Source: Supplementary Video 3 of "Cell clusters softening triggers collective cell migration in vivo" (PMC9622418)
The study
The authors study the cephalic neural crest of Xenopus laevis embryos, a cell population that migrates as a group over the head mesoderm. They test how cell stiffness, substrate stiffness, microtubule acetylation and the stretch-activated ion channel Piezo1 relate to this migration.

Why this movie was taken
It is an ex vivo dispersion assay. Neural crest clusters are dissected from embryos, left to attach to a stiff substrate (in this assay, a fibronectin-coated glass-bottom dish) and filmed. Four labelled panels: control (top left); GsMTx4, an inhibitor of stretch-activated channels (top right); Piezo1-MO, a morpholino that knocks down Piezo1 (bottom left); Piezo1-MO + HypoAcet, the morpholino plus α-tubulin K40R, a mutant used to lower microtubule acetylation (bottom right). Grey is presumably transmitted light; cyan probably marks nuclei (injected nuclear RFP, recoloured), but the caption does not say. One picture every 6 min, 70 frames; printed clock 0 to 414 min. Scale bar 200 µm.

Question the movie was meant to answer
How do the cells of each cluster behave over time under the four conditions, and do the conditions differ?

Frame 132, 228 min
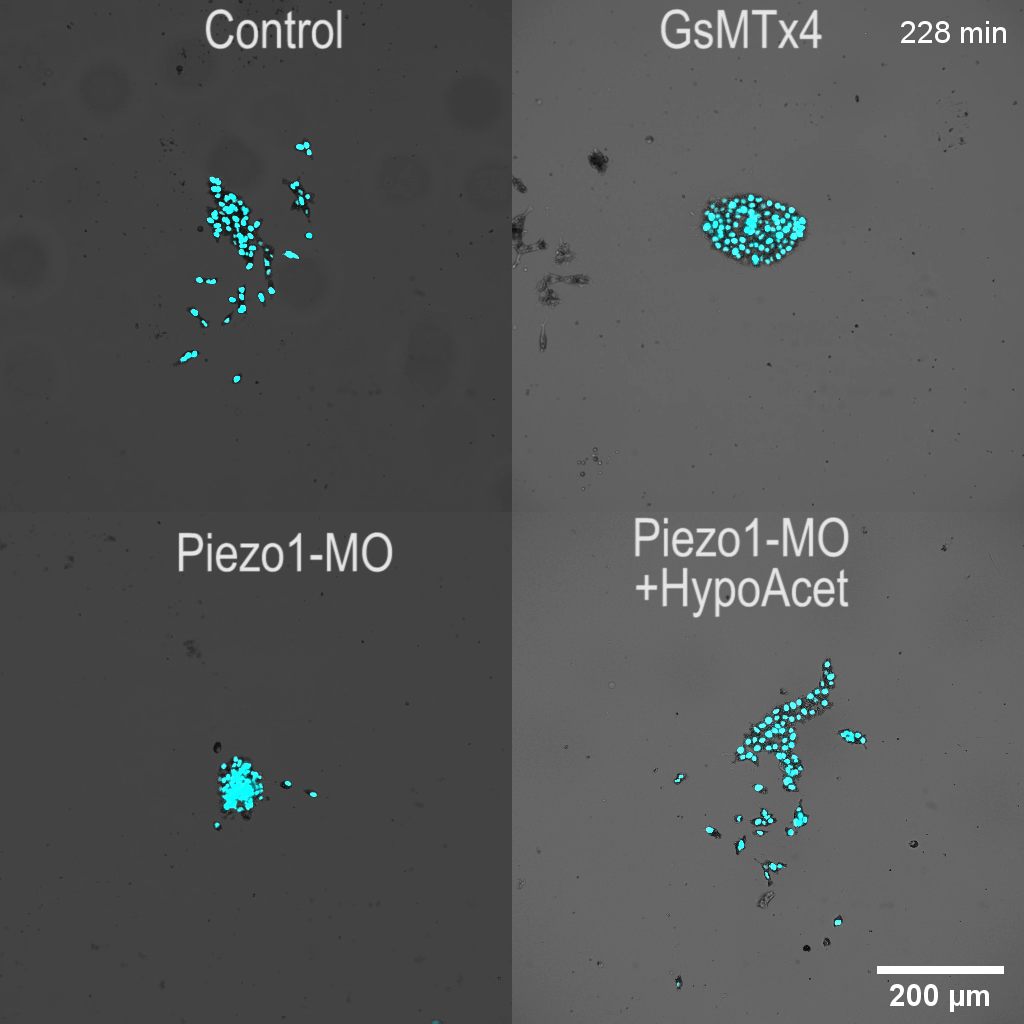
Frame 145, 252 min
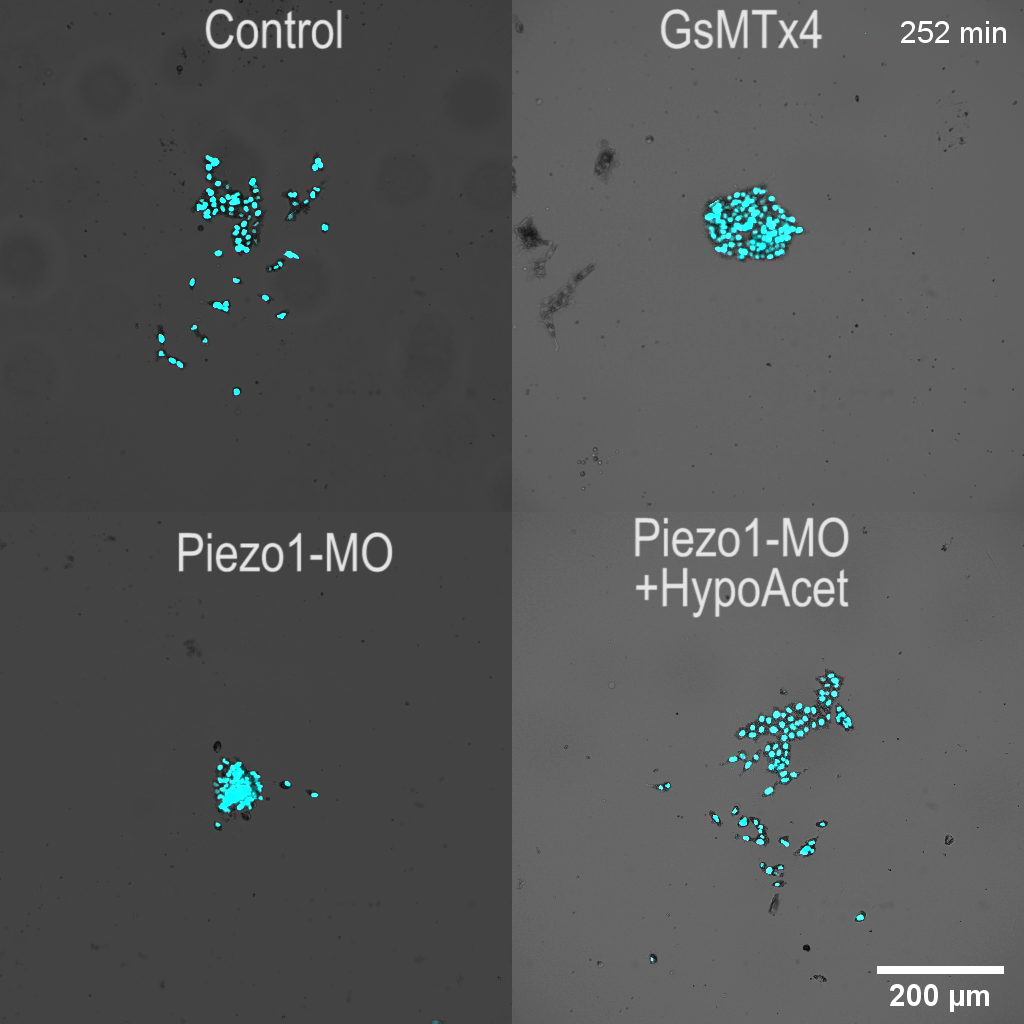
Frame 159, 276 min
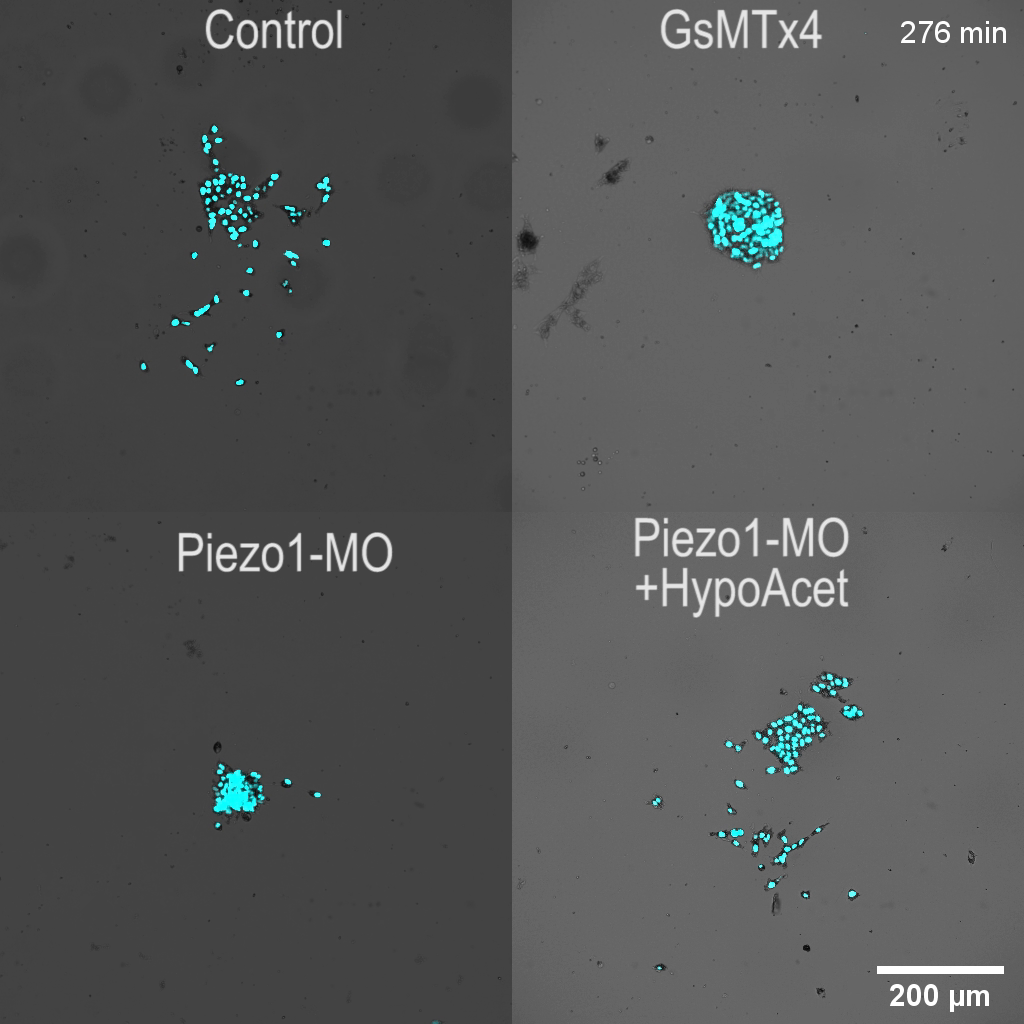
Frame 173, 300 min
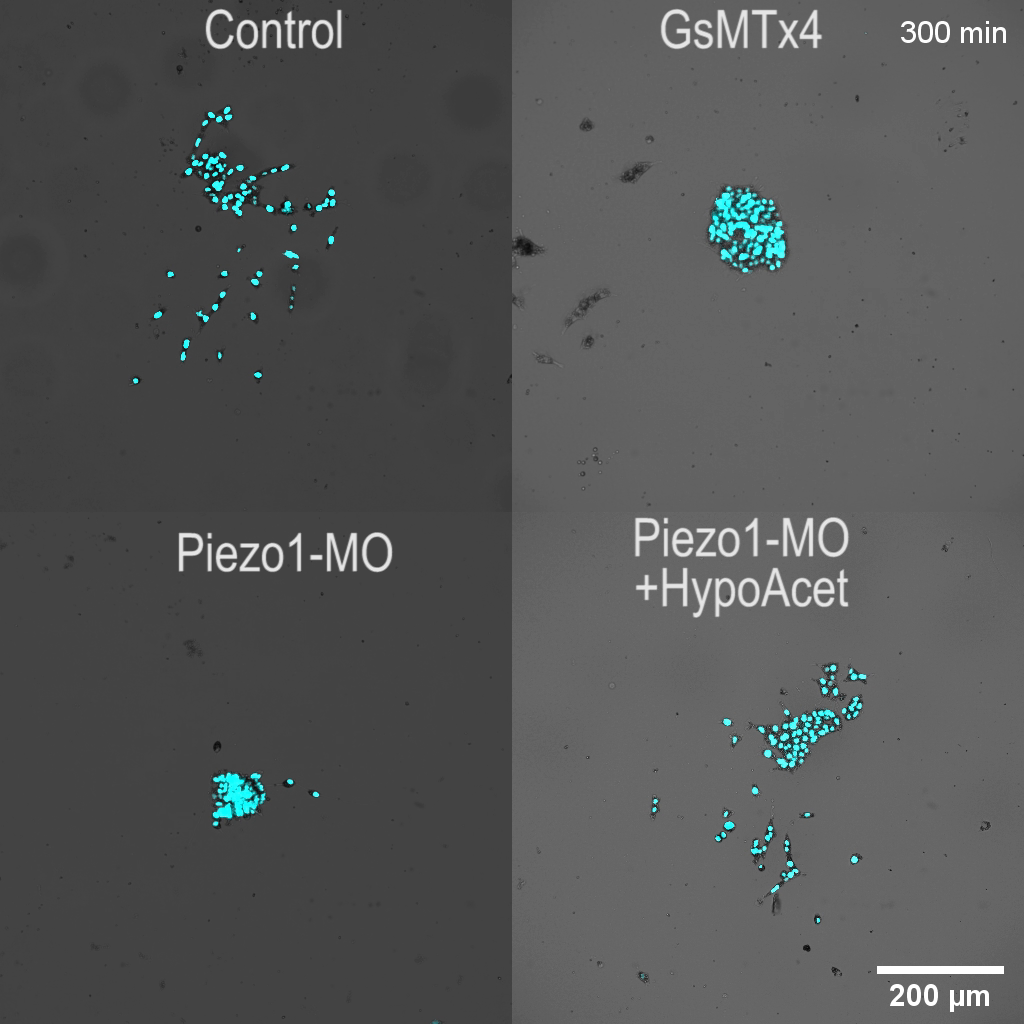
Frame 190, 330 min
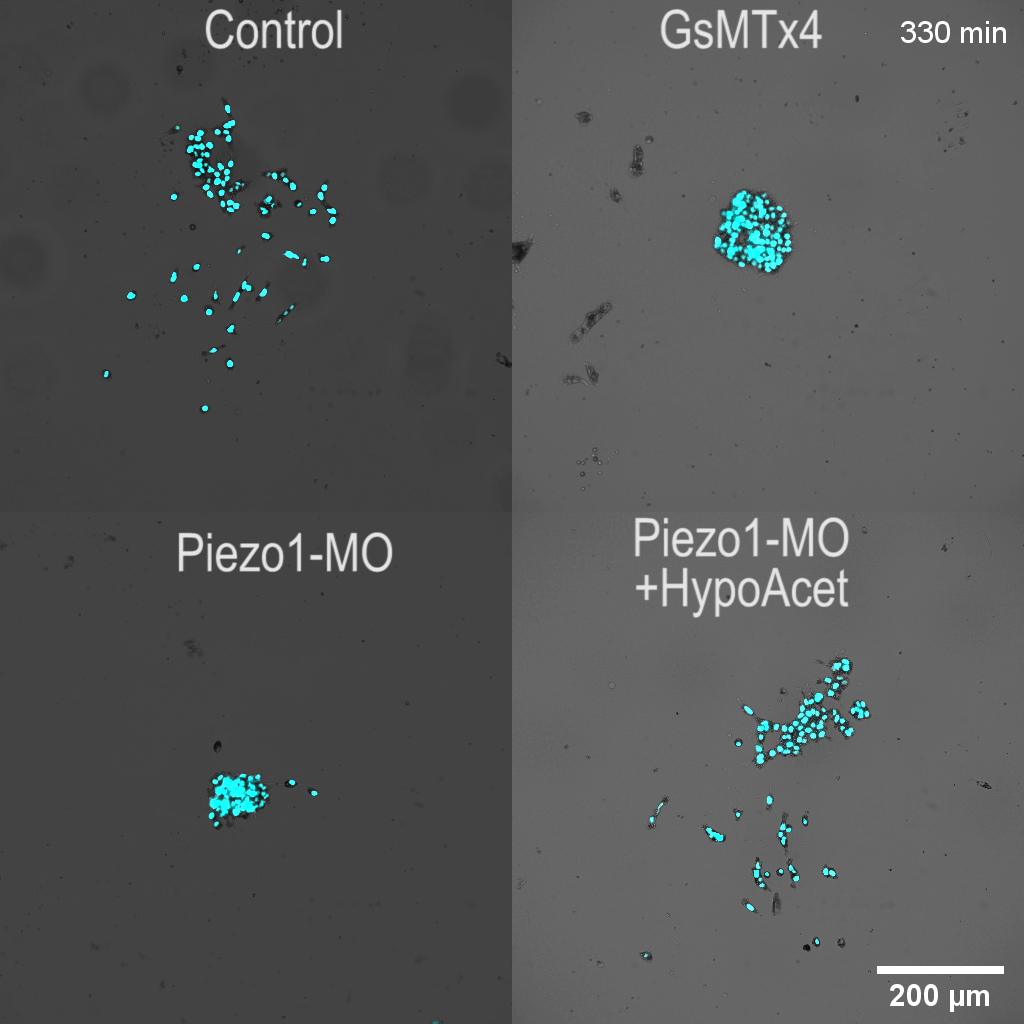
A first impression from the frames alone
Piezo1-depleted cells already outside the mound almost stop moving, so cohesion alone cannot explain failed dispersal. Seen: outliers crawled up to about 33 µm in an early interval of 30-36 min, then creep or stay put after about 230 min, while control singles run at roughly 1-3 µm/min with pauses. The outliers look separate from the mound, so junctional retention is not an obvious cause. Inference: long-term knockdown may weaken polarity, adhesion turnover or motility cell-autonomously, unlike the GsMTx4 sheet, which keeps deforming. Alternatives are dying cells or thin tethers too faint to see. If real, knockdown and acute block reach the same low dispersal score by different routes.

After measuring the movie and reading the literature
Two of three stalled stragglers are threaded together
In one Piezo1-depleted neural crest explant, three labelled cells outside the clump almost stop moving, but two of the three are joined to each other and to the clump by visible threads, so their stall does not show that free Piezo1-depleted cells lose motility.

The decisive tests are missing: no isolated Piezo1-depleted cells, no viability or cell-type marker, and no cut thread. What can be judged is whether these outliers support the reader's inference. They do not.

The stall is real. In one explant, 3 of 3 tracked labelled outliers slow from 0.60-0.75 µm/min in the first two hours to about 0.14-0.26 after 230 min; debris reads 0.02-0.05. Isolated control cells run at a median of 1.54 µm/min and rescue cells at 1.0-1.3 at those times. The early phase rests on two independent tracks, because two of the cells share one track until about 84 min. One cell stops at about 110 min and two at about 230.

The inference required separate cells. Two of the three are joined: a thread from the nearer to the farther right-hand cell beats its control lines in 37 of 37 time points, and a thread from the mound to the nearer cell does so in 24 of 35. Their movements correlate. The farther cell has a long outer process that appears, by eye, to lengthen while its nucleus stays put, with only weak numerical support. An unlabelled neighbour has the same bipolar form, so the form may reflect cell type and not knockdown.

Two further labelled cells outside the mound at the end move at 1.1-2.3 µm/min, within the control range. They were seen for 12 min each, and one may have settled from the medium.

Several measurements go against my reading. The third outlier has no clear thread and stalls first. Threads are visible while the right-hand pair still moves outward. Rescue cells, which carry the morpholino too, also slow with time. I therefore put anchored or bipolar thread-bearing cells at about 55% and cell-autonomous loss at about 30%.

The source paper reports reduced migration of knockdown cells and clusters and plots confined tracks with flat spreading in Extended Data Fig. 10. It does not single out these outliers or, in the text searched, mention threads. The nearest study I opened, PMC8714065, found the reverse on fibronectin: morphant crest dispersed more and moved faster, without added death. The two other movies lack this condition. What remains new is a small description from one explant, of a known kind.

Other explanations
1. Cell-autonomous loss of motility after Piezo1 knockdown (first reader), about 30%.
For: 3 of 3 tracked outliers stall, including C without a clear thread. The rescue singles, which also carry the morpholino, slow with time too (2.26 to 1.03 µm/min) while control does not. The paper reports reduced migration of knockdown cells and clusters.
Against: 2 of 2 late cells move at 1.1-2.3 µm/min; stall times differ by about 2 h; another laboratory measured faster Piezo1-MO crest cells on fibronectin.

2. Dying or unhealthy cells, about 10%.
For: rounded dark bodies, debris around the mound, and nuclear area falls slightly (A 36 to 28 px).
Against: nuclei persist unfragmented to the end, jitter exceeds debris, A's process persists. Piezo1-MO did not cause death in another study. No viability dye here.

3. Artefact (drift, repeats, compression), under 5%.
Against: repeats removed, debris static, control cells move under the same measurement. Compression changes at about 240 min, so thread growth across that time cannot be judged.

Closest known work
Nearest, opened: PMC8714065. Piezo1-MO Xenopus cephalic crest explants on fibronectin. Same tissue, knockdown approach and assay type. Opposite result: more dispersion, higher single-cell speed, no added death. No stall or threads in the passages read.

PMC9622418, source, opened: reduced spreading and short tracks; outliers not analysed.

PMC11695422, opened: in mouse enteric neurons Piezo1 activation shortens neurites and inhibition increases migration. Relevant only if the stragglers are neurons; other species, age and cell type.

Abstracts only: PMC9786993 (retraction fibres behind migrating cells), PMC8834106 (microtubule-based microtentacles), PMC12070061 (placodal neurons extend axons first in the trigeminal ganglion).

Left as new: only a description, in one explant, that 2 of 3 stalled Piezo1-MO stragglers are threaded and one bears a long outer process. Thin threads between or behind cells are a known kind of structure.

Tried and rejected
Drift and repeated frames as the cause of stillness: rejected. B-A thread as compression noise: rejected by parallel lines, 37 of 37. Not passed: mound-B thread in 11 of 35; growth of the lower-right thread, whose control lines cross debris, so only the kymograph suggests it; A's distal growth, by eye with weak support. C and A do not move together (-0.30, 29 points). Thread growth before 240 min cannot be measured because of compression. Threads on control singles were judged by eye only. Searches found no report of such stragglers.

